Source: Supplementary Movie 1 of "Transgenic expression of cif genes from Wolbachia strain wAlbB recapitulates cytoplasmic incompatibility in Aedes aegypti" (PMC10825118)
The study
The authors make transgenic Ae. aegypti carrying cifA and/or cifB, two genes from the Wolbachia strain wAlbB that are linked to cytoplasmic incompatibility (embryo death in certain crosses), and test what the genes do in the male and female germline.

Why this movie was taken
To compare reproductive tissues of males expressing cifB alone, under the testis-specific Beta-2-tubulin (β2t) promoter, with those of wild-type males. Left panel, labelled WT: wild-type. Right panel, labelled β2t-cifB: transgenic; which of the two insertion lines is not stated. Testes, seminal vesicle and accessory glands were dissected together from 5-day-old males in PBS, mounted on a slide, and the coverslip lightly pressed to break the tissue. Brightfield time-lapse with a 10x objective; no stain or fluorescent marker. The black arrow in the left panel was added by the authors. Frame interval, total duration and scale are not given.

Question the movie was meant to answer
What, if anything, comes out of the broken tissues in each genotype, and do the two differ?

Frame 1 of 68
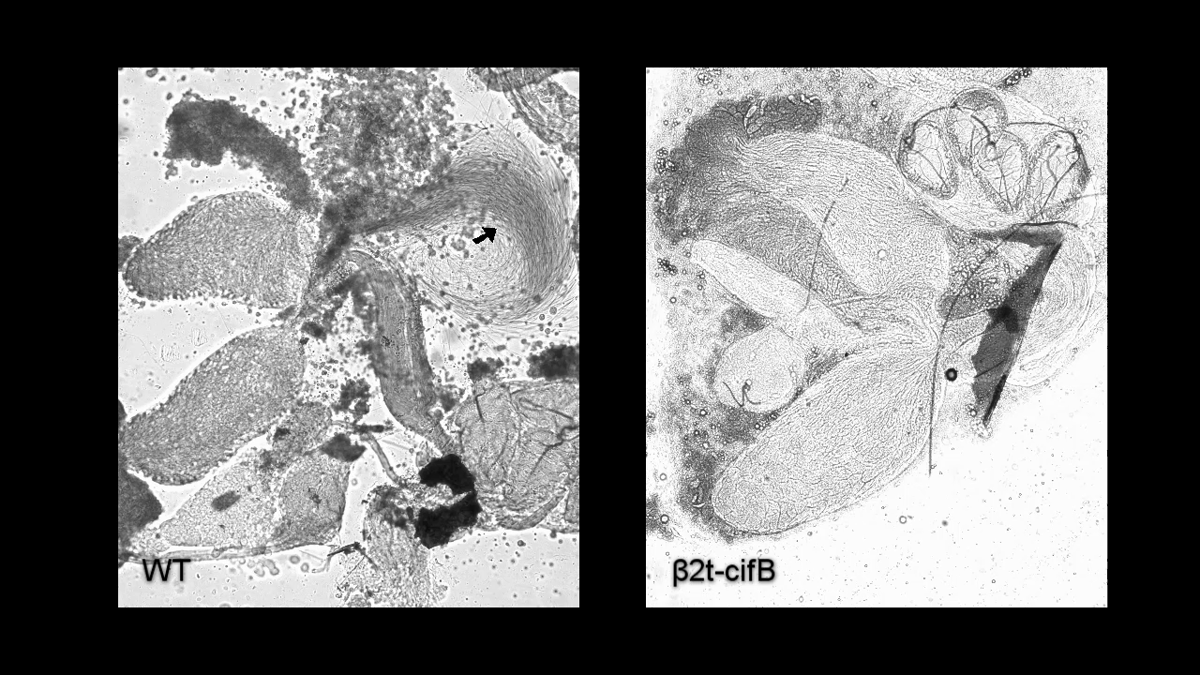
A male mosquito makes sperm in paired testes, where germ cells divide, undergo meiosis and elongate inside cysts. Mature sperm pass down ducts to the seminal vesicle for storage, and paired accessory glands add seminal secretions at mating. Because the β2t promoter drives cifB in the male germline, any direct effect should fall on developing sperm, leaving accessory glands largely spared. Breaking the tissues tests whether mature sperm are present to escape and whether their flagella beat.

The wild-type male has already released sperm: at the arrow, a dense sheaf of long, hair-like cells curves into a swirl and frays into single filaments at its edge. Such parallel packing is expected of very long, thin cells bundled together or aligned by their neighbours; one frame cannot show whether they swim. The two cobbled, rounded lobes are probably accessory glands, and the loose round particles are probably secretory granules or cell debris.

In the β2t-cifB male, large lobes, probably also accessory glands, lie amid spilled granular material, and no comparable dense sperm swirl is obvious. Faint curved lines near the dark fragment could be filaments or folded membrane. This preparation is lighter and differently broken, so absence of sperm cannot yet be concluded.

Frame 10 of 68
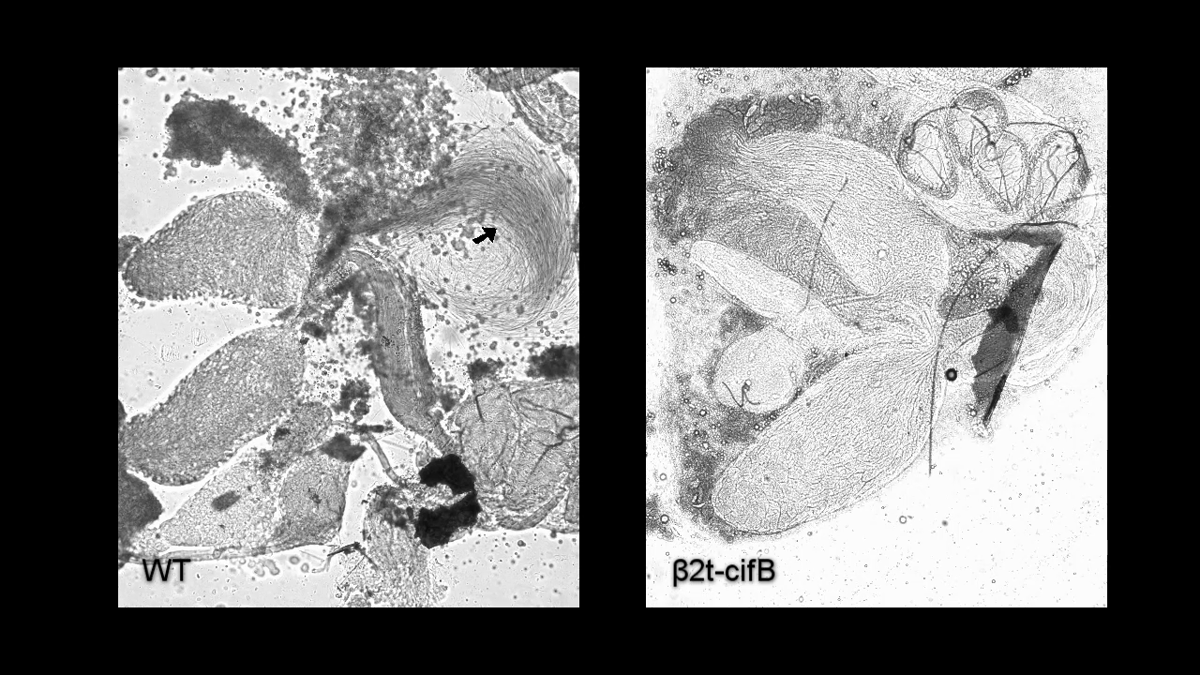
The released wild-type sperm now behave as an active mass. From moment to moment the filaments beside the arrow rearrange, and the dense sheaf shifts and spreads along its curve. A few round particles lodged among the sperm are carried along the same arc, away from the broken tissue, while the neighbouring lobes and ducts stay put. Drift of the whole preparation therefore cannot explain the movement. Most likely many flagella are beating side by side, and crowding keeps these long cells aligned so that they circulate together. Fluid or sperm still being squeezed from the rupture could add to it, and individual flagellar beats are not resolved here.

The β2t-cifB tissue is moving too, but differently. Finely striated material in the lower large lobe creeps toward the lobe's narrow neck, and from there a smooth stream runs back between the lobes toward the dark spill at their far side. This is probably accessory-gland secretion being pushed out by the coverslip; in Ae. aegypti the glands fill with secretion and join at their bases [PMC12217529]. The faint arcs beside the dark fragment stay fixed. They look like looping filaments, so sperm may be present there, but missing sperm cannot yet be told from sperm that are present but poorly motile.

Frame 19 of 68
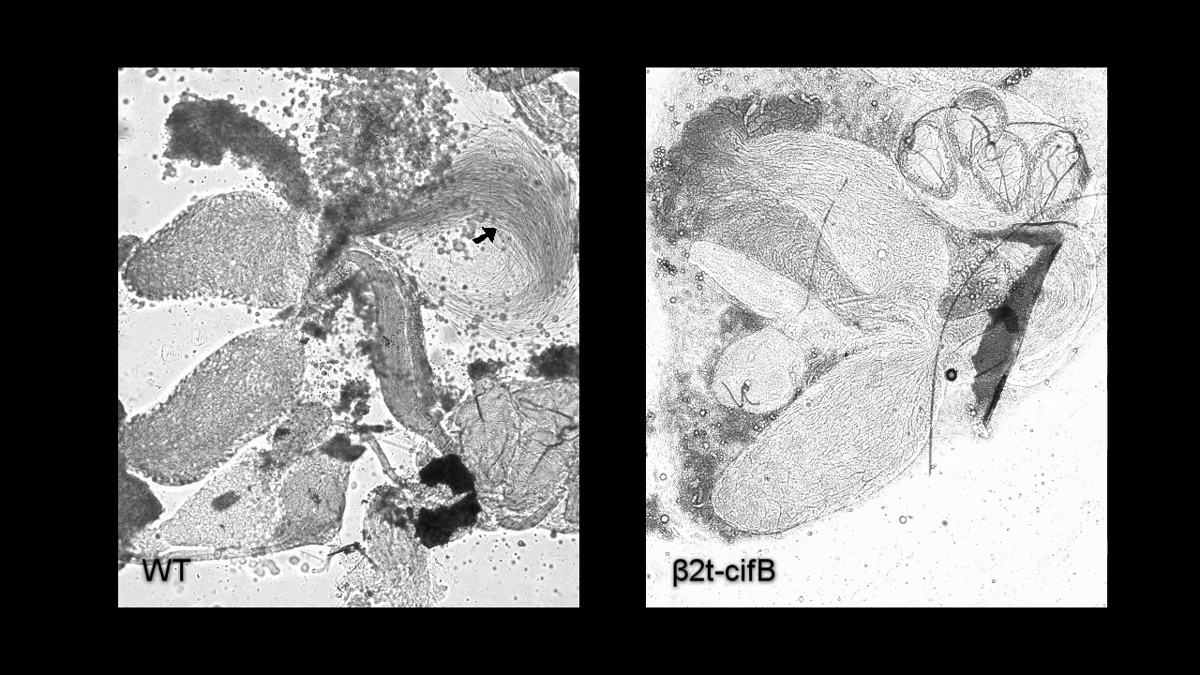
The wild-type sperm keep circulating as a collective, and the sheaf is beginning to fan out. Its far, dense end beyond the arrow has grown paler and moved toward the outer side of the curve, while single strands spread past the sheaf's outer edge. Particles within the sheaf travel around the arc several times faster than those at its margin, which creep slowly in the same sense. That excludes drift of the whole slide, but not a local current fed from the rupture. Near the quiet centre of the swirl, where there is little net transport, filaments still lose their arrangement within a few frames. Such reshuffling in place fits beating and sliding flagella better than outflow alone. The sheaf still tapers back to the broken tissue, so more sperm may be feeding in.

The β2t-cifB stream between the lobes keeps flowing at a steady pace. Its striations travel almost without changing their pattern, as expected of a viscous secretion pushed along passively. The arcs beside the dark fragment hold still, so if they are sperm, they show no collective movement. The darker branching lines in the rounded bodies above are probably tracheae, perhaps in rectal papillae, and should not be counted as sperm. Few sperm, immotile sperm or sperm still enclosed in tissue all remain possible.

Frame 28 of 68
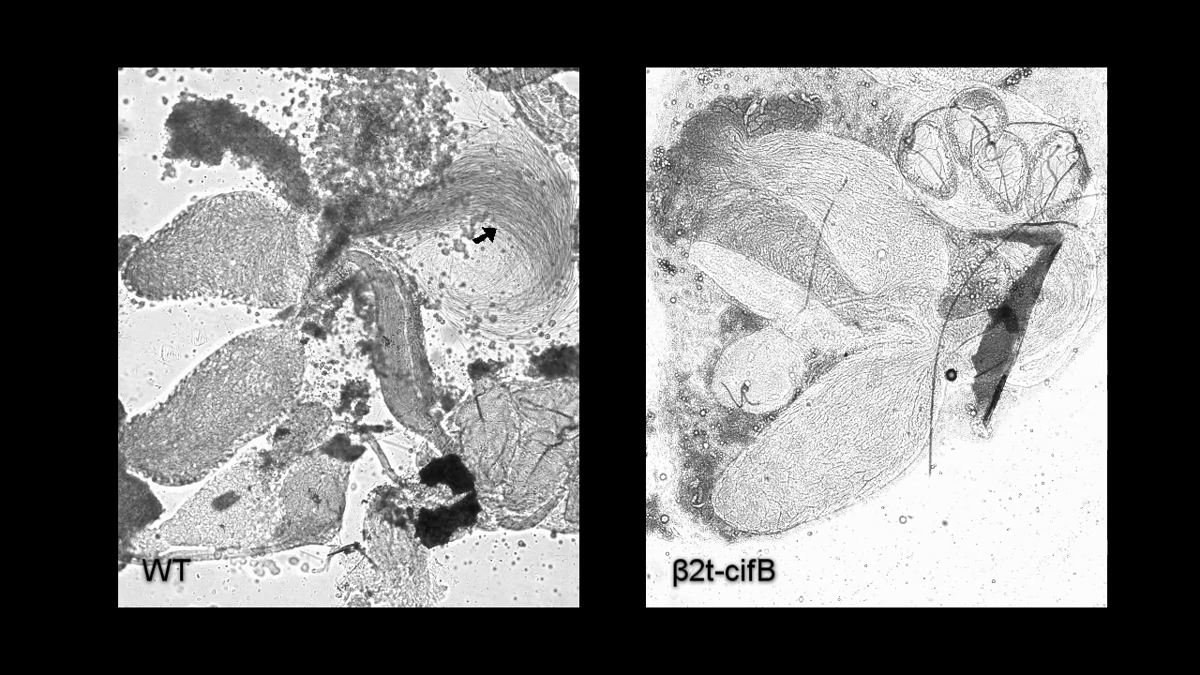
The wild-type sperm continue to circulate, and the mass is now loosening as it turns. The compact band along the outer curve has thinned into separate strands with paler gaps, while fine filaments trace more complete arcs around the inside of the swirl, below the arrow. Particles caught among the strands change position along the curve, yet the clumps near the centre and the debris outside barely move. Sperm are therefore probably sliding past one another and spreading from a packed bundle into a looser vortex, as expected if beating flagella push long, aligned neighbours along a shared curved path. The sheaf remains connected to the ruptured tissue without obvious depletion there, so continued supply remains possible.

The β2t-cifB tissue goes on extruding its striated material, which leaves the neck fastest and slows as it spreads toward the dark spill. That slowing is what a fluid does when a narrow stream widens. Granular clumps at the spill's outer margin are being nudged outward, so material is still arriving behind them. No swirling sperm mass emerges, and the looping arcs beside the dark fragment stay fixed, which does not reveal whether sperm are scarce, immotile or still enclosed.

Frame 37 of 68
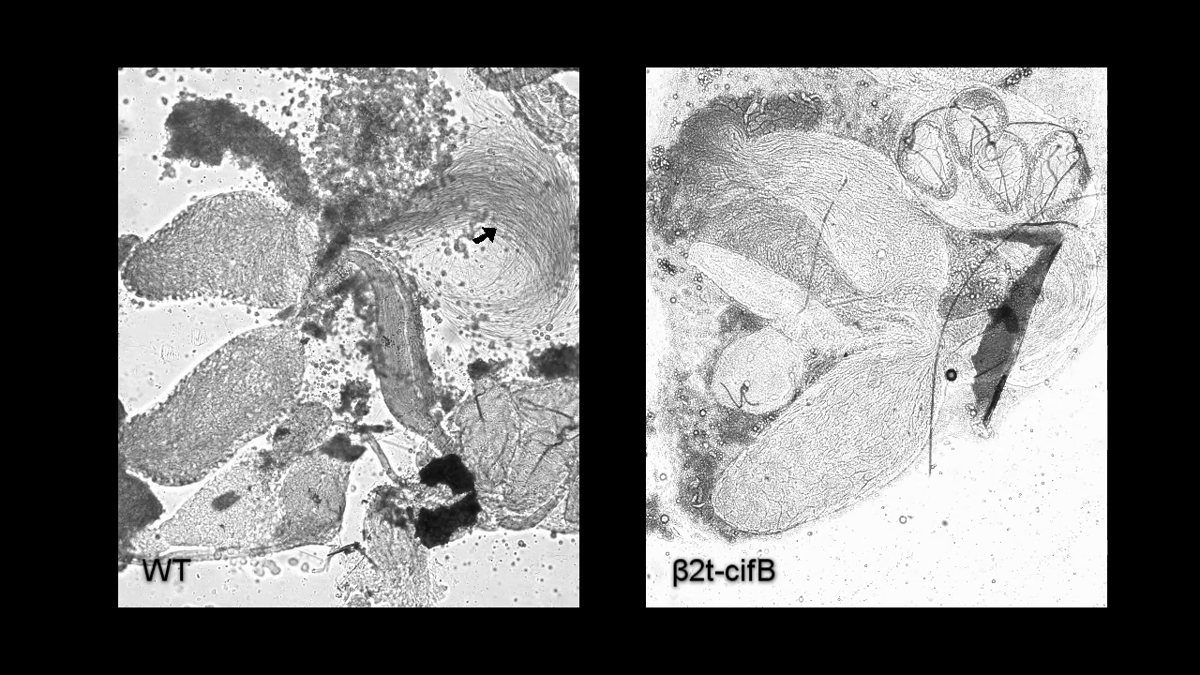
The wild-type sperm keep turning within the same vortex, and the loosening now reaches back toward its source. Where the sheaf leaves the ruptured tissue, the tight dark band has broadened into paler, more separate strands, while sperm still pack the outer curve beyond the arrow. Particles caught in the sheaf shift along it in small steps, but the clumps just inside the curve stay nearly in place. At this scale viscosity stops coasting almost at once, so continued circulation needs a continuing drive. Two are plausible together: beating flagella, and outflow from the rupture, since transport is fastest in the sheaf and falls off along the far side of the curve. The thinner root suggests that sperm are leaving it faster than they are replaced, or simply fanning apart; this weakens my earlier impression of no depletion there.

The β2t-cifB stream shows how well outflow alone can keep material moving: it still runs from the neck at an unhurried, constant pace, with the gland contents behind it drawn along. The arcs beside the dark fragment neither turn nor spread. If they are sperm, they lack the collective motion seen in wild type.

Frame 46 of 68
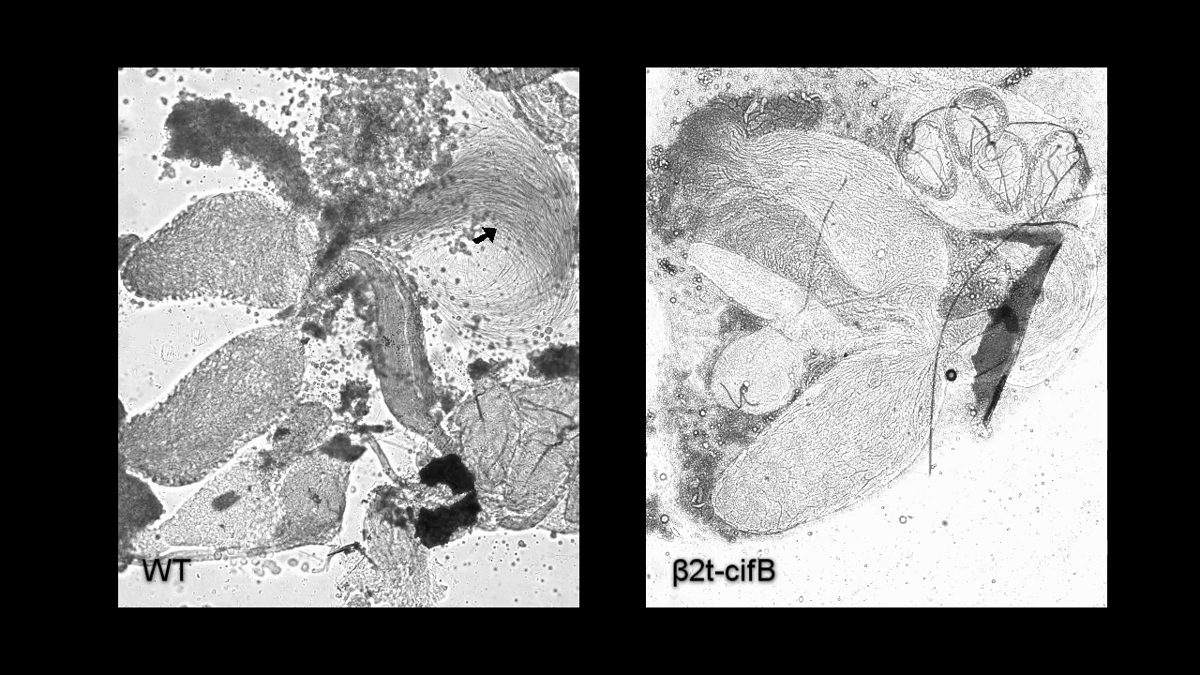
The wild-type sperm are still driving the vortex, which now looks more like sustained turnover than a brief burst on rupture. Strands along the outer curve keep changing their spacing and bending past one another, and small particles among them shift along the arc, yet the swirl keeps its overall shape and the neighbouring lobes and duct stay still. A steady pattern built from moving parts fits flagella that keep beating while crowded neighbours hold the cells in line. The sheaf's root has barely thinned further, so my suggestion that sperm were leaving faster than they were replaced gains little support; fanning apart, or continued supply, fits as well.

The β2t-cifB gland material keeps streaming out between the lobes without slowing, so pressure on the gland has not yet been relieved. Its striations glide along together, unlike the constantly reshuffling wild-type strands. The fixed arcs beside the dark fragment are smooth and nearly concentric, rather like the wild-type swirl, so released but non-motile sperm are a plausible reading. Folded membrane remains possible, and neither their identity nor the cause of their stillness is shown here.

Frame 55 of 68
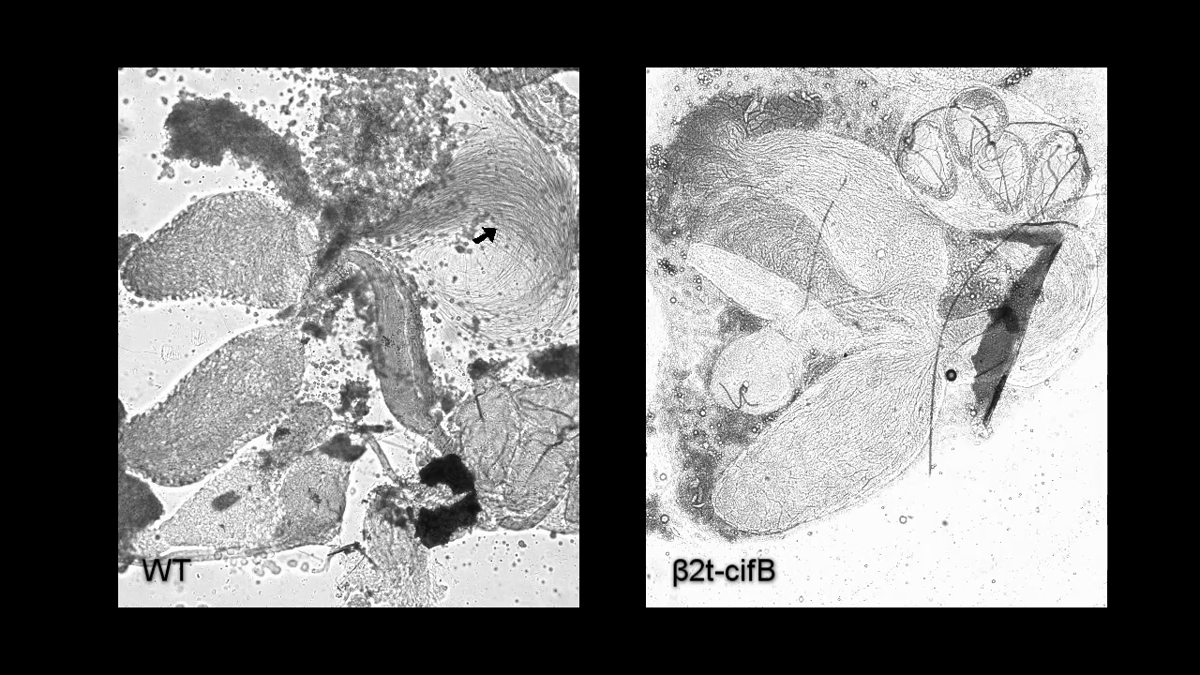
The wild-type sperm are still circulating, with no clear sign of slowing. Fine strands along the curve beyond the arrow keep changing their spacing, and the small particles among them shift in small steps, while the surrounding lobes and duct stay still. Some of the loose clump at the sheaf's inner edge, beside the arrow, has also shifted relative to its neighbours. My earlier description of those clumps as nearly fixed therefore holds less well at this edge, where moving sperm probably drag or nudge whatever they touch. Local displacement like this excludes a current through the whole preparation, but would also follow from sperm flowing out past the clump.

The β2t-cifB striations between the large lobes continue to travel from the neck toward the dark spill, and those over the upper lobe creep slowly the same way. They move as a smooth sheet, without curling into a vortex or fraying into separate filaments, so gland secretion under pressure explains them better than swimming sperm. A few sperm carried passively in the stream could not be recognised. The arcs by the dark fragment remain still, so no collective motility is seen there, though weak individual beating could go unresolved.

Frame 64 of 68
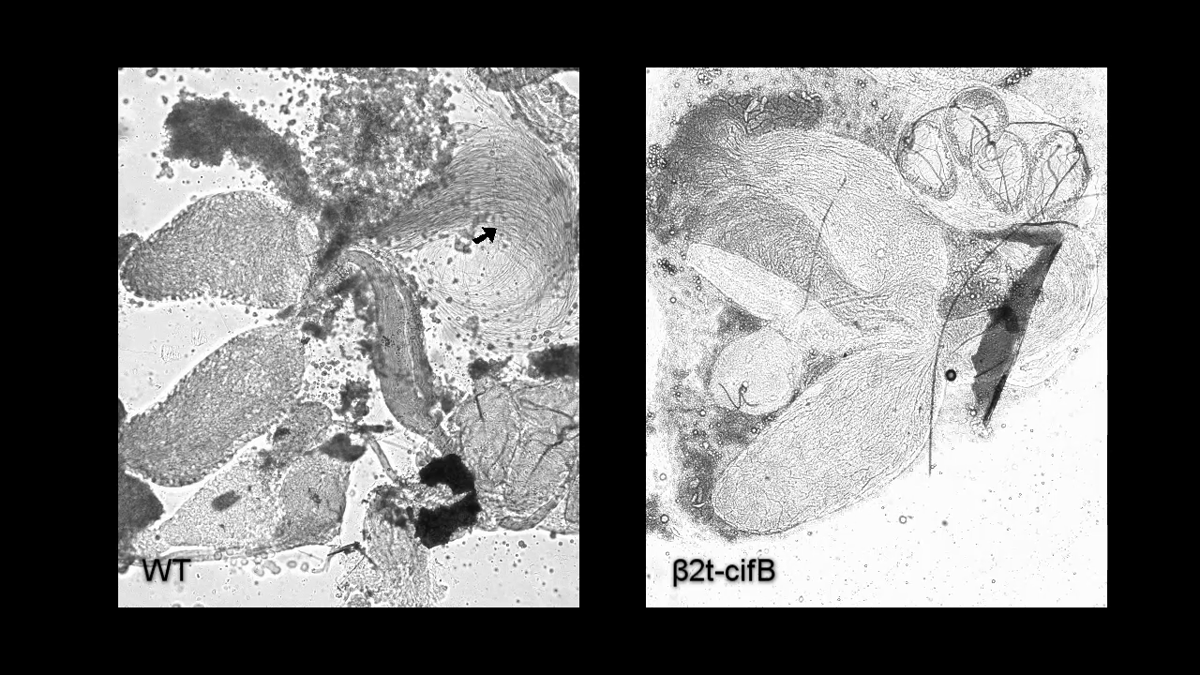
The wild-type sperm are still moving in the vortex as the movie nears its end, so whatever drives them has lasted the whole recorded interval in PBS mixed with fluid from the broken tissues. The crowding within it keeps shifting: a small dark patch has become more distinct at the outer edge beyond the arrow, probably where strands bunch or overlap against the margin, while fine filaments inside the curve trace clearer, more nearly closed loops. The loose clump beside the arrow is again slightly reshaped, although neighbouring lobes and duct hold still. Local bunching within a lasting swirl fits many flagella pushing crowded, aligned cells.

The β2t-cifB gland is still emptying: striated material keeps leaving the neck, and the granular edge of the spill has been pushed further outward. The arcs beside the dark fragment keep their pattern. The supported difference is therefore in the kind of movement: a reshuffling, curling sperm mass in wild type, but only a smooth, passive-looking stream here. Whether cifB caused it by lowering sperm number, release or flagellar function cannot be told from one preparation per genotype, broken differently.

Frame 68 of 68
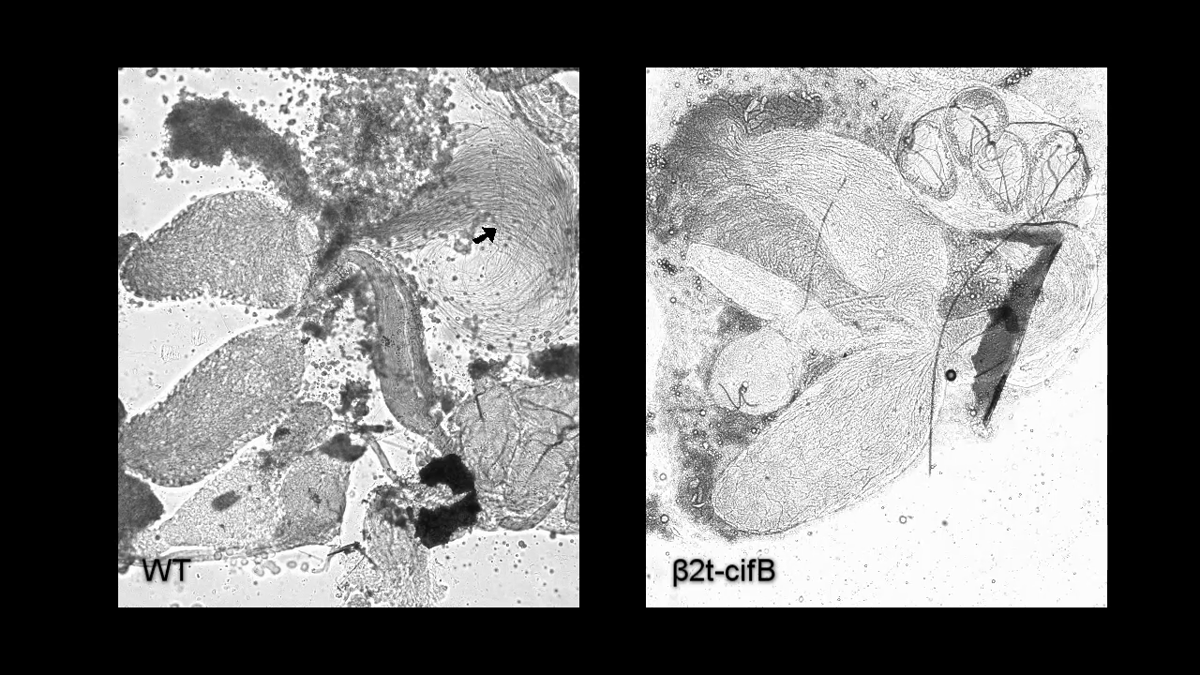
The wild-type sperm are still moving as the recording ends, and over this short interval they mainly hold the pattern they have built. Strands along the curve beyond the arrow shift in spacing, while the clump beside the arrow and the neighbouring duct stay in place. The dark patch at the outer margin persists even though the strands around it rearrange. That suggests a crowded zone that sperm bend through or overlap in, rather than one object being carried along, though single cells cannot be followed through it. Gland secretions mixed into the PBS could help sustain motility, but that is a guess.

The β2t-cifB stream also runs to the end. Over the whole movie it has advanced from the neck by roughly one-seventh of the lower lobe's length, while the arcs beside the dark fragment have not moved. The tissue was therefore broken enough to release its contents, yet no motile sperm mass came out with them. The movie shows abundant, collectively moving sperm in wild type and none detected with cifB. It does not show whether cifB males make few sperm, immotile sperm or sperm that were not released; counts, higher magnification and replicate dissections would be needed.

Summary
In a male mosquito, testes make long flagellated sperm, the seminal vesicle stores them, and accessory glands add seminal secretions. β2t-driven cifB should act mainly in the germline. In the wild-type male, sperm had already escaped by frame 1 as a dense, parallel sheaf. From then on the sheaf flowed away from the rupture and curled into a vortex beside still tissues, carrying particles around it in one direction. The packed band fanned out, its far end paling from frames 10–19 and its root by frame 37. By frames 55–68, filaments traced nearly closed loops inside the curve, and motion continued to the end. Beating flagella are the likeliest cause of the local reshuffling, while outflow from the rupture probably adds to transport along the sheaf.

The β2t-cifB tissue moved throughout, but in another way. Contents of the lower large lobe, probably an accessory gland, crept to its neck and streamed back between the lobes, slowing as they spread and pushing the granular spill outward. The stream advanced by roughly one-seventh of the lobe's length at a nearly constant pace, with its striations travelling together: most likely secretion squeezed out passively. The arcs beside the dark fragment kept their pattern and place. Real elapsed times are unknown.

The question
Partly answered. Wild-type tissue releases abundant sperm that move collectively: frame 1 shows the sheaf, and frames 19, 37, 55 and 68 show it rearranging while neighbouring organs stay put. β2t-cifB tissue releases a smooth stream of gland material and granules, but I detect no motile sperm mass in it. Because that tissue was visibly discharging its contents, lack of breakage alone is a poor explanation, although the seminal vesicle itself cannot be identified there. The authors' legend reads the result as mature sperm released from wild type but not from β2t-cifB males. The fixed arcs could still be non-motile sperm or folded membrane, so the movie alone cannot separate few or no sperm from immotile or unreleased sperm. With one preparation per genotype, broken differently and unlike in contrast, it also cannot establish that cifB caused the difference.

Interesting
First, the two preparations contrast active-looking with passive-looking movement. Near the quiet centre of the wild-type swirl, filaments lose their arrangement within about six frames, whereas the cifB stream keeps its pattern as it travels. I am confident of this difference, less so that flagellar beating is its only cause. Blocking dynein in wild-type sperm, while tracking tracer beads, would separate flagellar drive from outflow.

Second, the β2t-cifB preparation contains smooth, fixed arcs beside the dark fragment. They could be sperm with inactive flagella; my confidence is low. DNA and axonemal tubulin staining, with high-speed imaging at higher magnification, would identify them and reveal weak beating.

Third, the probable accessory glands look coarsely cobbled and hold still in wild type, but are finely striated and discharging with cifB. Pressure and the place of rupture are the likeliest explanation; different secretory filling is possible, with low confidence. Blinded imaging of unpressed glands from age-matched males of both insertion lines would test it.

